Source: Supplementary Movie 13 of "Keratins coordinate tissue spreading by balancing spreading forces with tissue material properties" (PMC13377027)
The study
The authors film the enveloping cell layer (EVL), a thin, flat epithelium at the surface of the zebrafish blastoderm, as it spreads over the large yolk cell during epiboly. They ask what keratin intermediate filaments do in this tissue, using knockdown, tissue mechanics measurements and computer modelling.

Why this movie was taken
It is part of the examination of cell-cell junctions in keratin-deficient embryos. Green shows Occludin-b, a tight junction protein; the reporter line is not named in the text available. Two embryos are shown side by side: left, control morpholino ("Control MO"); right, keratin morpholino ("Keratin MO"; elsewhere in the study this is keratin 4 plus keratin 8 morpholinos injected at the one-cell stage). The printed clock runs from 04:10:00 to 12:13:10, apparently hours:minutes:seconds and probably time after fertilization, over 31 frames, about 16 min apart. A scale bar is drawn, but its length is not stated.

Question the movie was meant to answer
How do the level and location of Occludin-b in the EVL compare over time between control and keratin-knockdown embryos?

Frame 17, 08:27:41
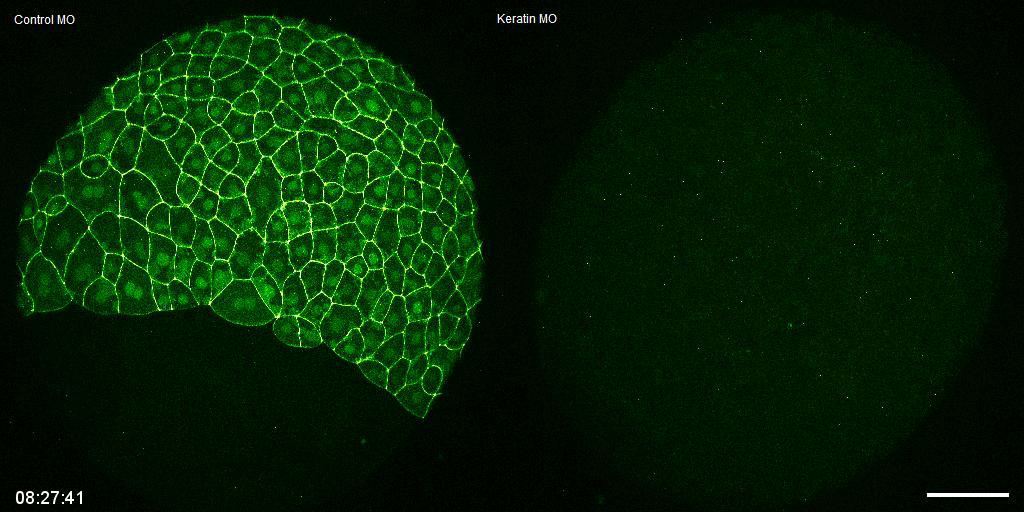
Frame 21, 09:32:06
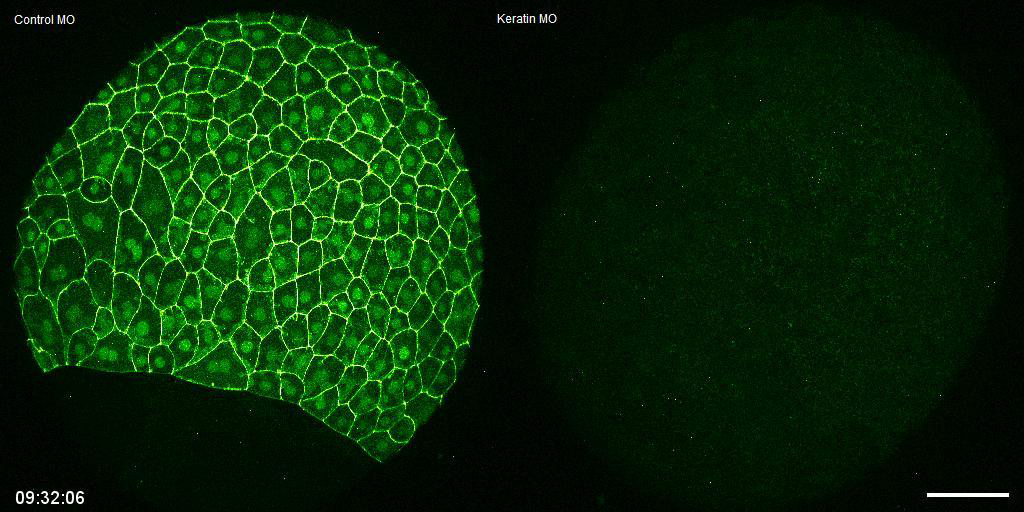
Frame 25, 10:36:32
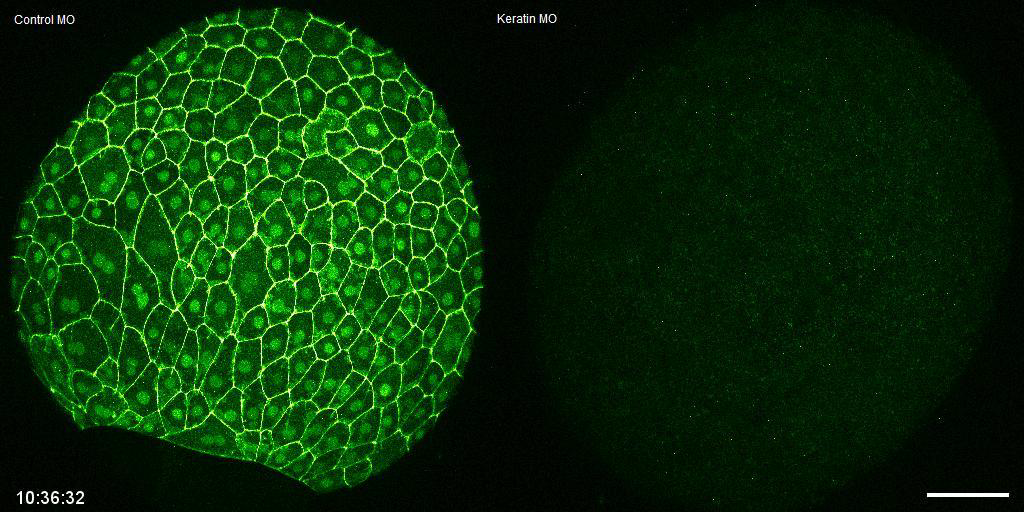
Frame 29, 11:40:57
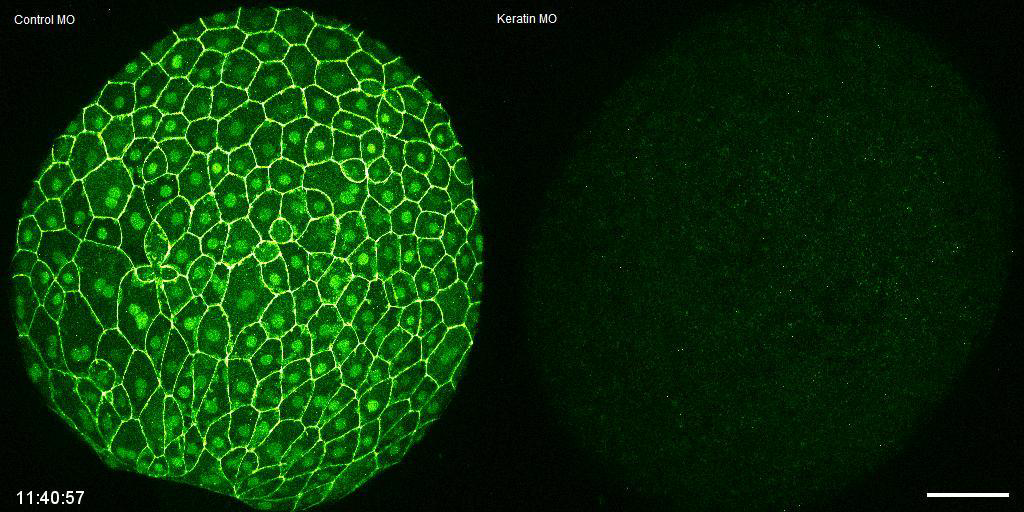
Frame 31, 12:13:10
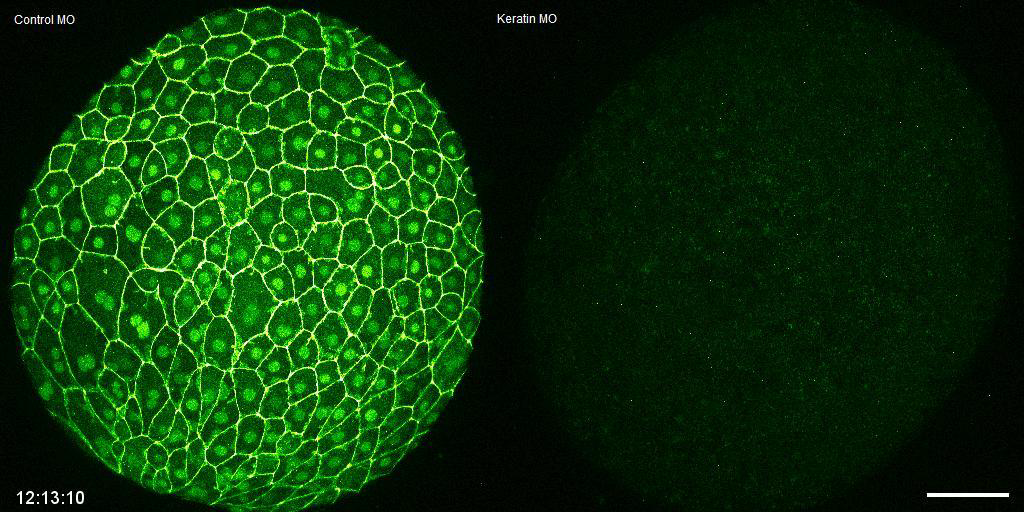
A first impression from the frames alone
A large cell with a faint double nuclear signal becomes a pinwheel of several profiles, then flattens back into the sheet. Seen: the cell has a broad, dim, apparently paired internal signal up to about 11:08. It loses this signal by 11:24 and is replaced at 11:40 by several petal-like Occludin-b outlines meeting near one point. By 11:57-12:13 the main profiles have enlarged, some regain faint round signals, and one junction line ends as a free hook. Established: multinucleate EVL cells with extra centrosomes can cleave along several planes, as in rab25 mutants. Inference: this may be one-step multipolar cytokinesis in a control cell, turning an oversized cell into several ordinary ones without visibly opening the barrier. The re-expansion argues against extrusion. The hook suggests a furrow that stalled or regressed, leaving a partly assembled junction.

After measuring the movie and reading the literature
Two-nucleus skin cell splits four ways, partly undone
In one control zebrafish embryo, a large surface cell that appears to have two nuclei pinched into four lobes at once, but one of the new dividing walls lost its junction marker within 16 minutes, leaving two outlined compartments, one with two small nuclear signals.

The claim rests on two cells in one embryo, and the tests that would settle mechanism (spindle, membrane, z-sections, barrier tracer, faster frames) cannot be run on this film.

The event is real. One of the largest EVL cells in the control carries a dim double nuclear signal for over an hour. It stands 1.3-1.5 times above cytoplasm in frames 24-27 and is gone in frame 28 (1.03), as expected on entering mitosis. Sixteen minutes later the cell has contracted to 43% of its area as four Occludin-b-bounded lobes meeting near one point. Six of six other dividing cells inspected made two lobes, so the pinwheel is not how this marker shows an ordinary division.

It is not a clean four-way split. Frame 30 shows three compartments; in frame 31 the upper wall between two of them is missing. Its contrast falls from 123 to 19.5, below 99% of sampled walls, while the lower part of the line stays bright (117). That lower part is the 'hook'. Interior values overlap weak walls in this test, so it supports loss of the wall but does not prove membrane fusion. Two small nuclear signals share the merged compartment. The film therefore ends with two compartments covering about 90% of the parent area. This argues against extrusion, contradicts the idea of several ordinary cells, and supports the idea of a regressed furrow.

A second binucleate cell nearby loses its nuclei, forms unequal lobes with a transient hook, and leaves at least two nucleated daughters and a tiny profile. No lost wall was demonstrated there, so regression is 1 of 2. Other controls gave no clear case: one ambiguous E-cadherin cluster, none in the Jup-a control, neither showing nuclei.

The source paper uses the movie only for Occludin-b intensity; Fig. 3 and Supplementary Fig. 3D show no division or nuclei. The kind of event is known: in rab25 mutants binucleate EVL cells divide along several planes, and 6 of 21 snap back. What is left as new is its occurrence in a control-morpholino embryo and a wall lost after it looked complete with a tight-junction protein.

Seen: lobes, nuclear signal loss, part of a junction line lost. Untested: why cells were binucleate, pole number, membrane fusion, barrier. This embryo has many binucleate cells and closes late, so injection or imaging stress is a serious alternative cause. A membrane-plus-histone film every 1-2 minutes in uninjected embryos would decide.

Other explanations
1. Two fast successive bipolar divisions within one interval: about 6%. Lobes are at the same contracted stage and ordinary divisions take about 2 frames from nuclear loss to nuclear return; not excluded at 16 min.
2. Extrusion, blebbing or death: about 4%. About 90% of area is recovered in the sheet and nuclear signals return.
3. Overlap with a neighbour's division: about 4%. Surrounding neighbours keep their nuclei in frames 28-31.
4. Wall persists but lost Occludin-b or left focus: about 28%. The same line is bright 8 px lower, which speaks against plain defocus; no membrane marker tests the rest.
5. As to cause, an unhealthy, injected or photostressed embryo: quite possible and untested. Many cells here are binucleate, and closure is at about 11:40, whereas the Jup-a control nearly closes at 09:40.

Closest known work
PMC8034978 (rab25, eLife 2021; opened; text only) is nearest. Same: EVL in epiboly, binucleate cells stay mitotically active, multipolar cytokinesis, 15/21 complete cleavage with small daughters, 6/21 snap back after furrow ingression. Differs: rab25b mutants with membrane, actin and nuclear markers; in the passages read, multipolar division is not described in wild type, nor with a tight-junction reporter, nor a junction left as a free hook. Left as new: 2 cells in 1 control-morpholino embryo, and 1 wall lost after it looked complete with Occludin-b.
PMC7349700 (Dictyostelium multinucleate furrows; abstract only) and PMC11090133 (hepatocyte late cytokinetic regression giving binucleate cells; abstract only): same principle, other systems. Campinho 2013 (oriented EVL divisions) was not found and not read.

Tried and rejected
Wide-box nuclear contrast picked up cell walls and was replaced by a nuclear box (its frame 27 maximum still touches a wall, so means are used). Watershed split the top lobe in frame 30; a hand outline was used. Right-edge candidate, frames 29-31: ordinary two-lobe division. E-cadherin cluster, frames 35-37: about five small profiles, may be neighbouring bipolar divisions, not counted. E-cadherin bright spot at frame 21: not interpretable. Jup-a quarter, frames 33-47: no pinwheel made out. Claim dropped: that wall loss also occurs in the second cell.

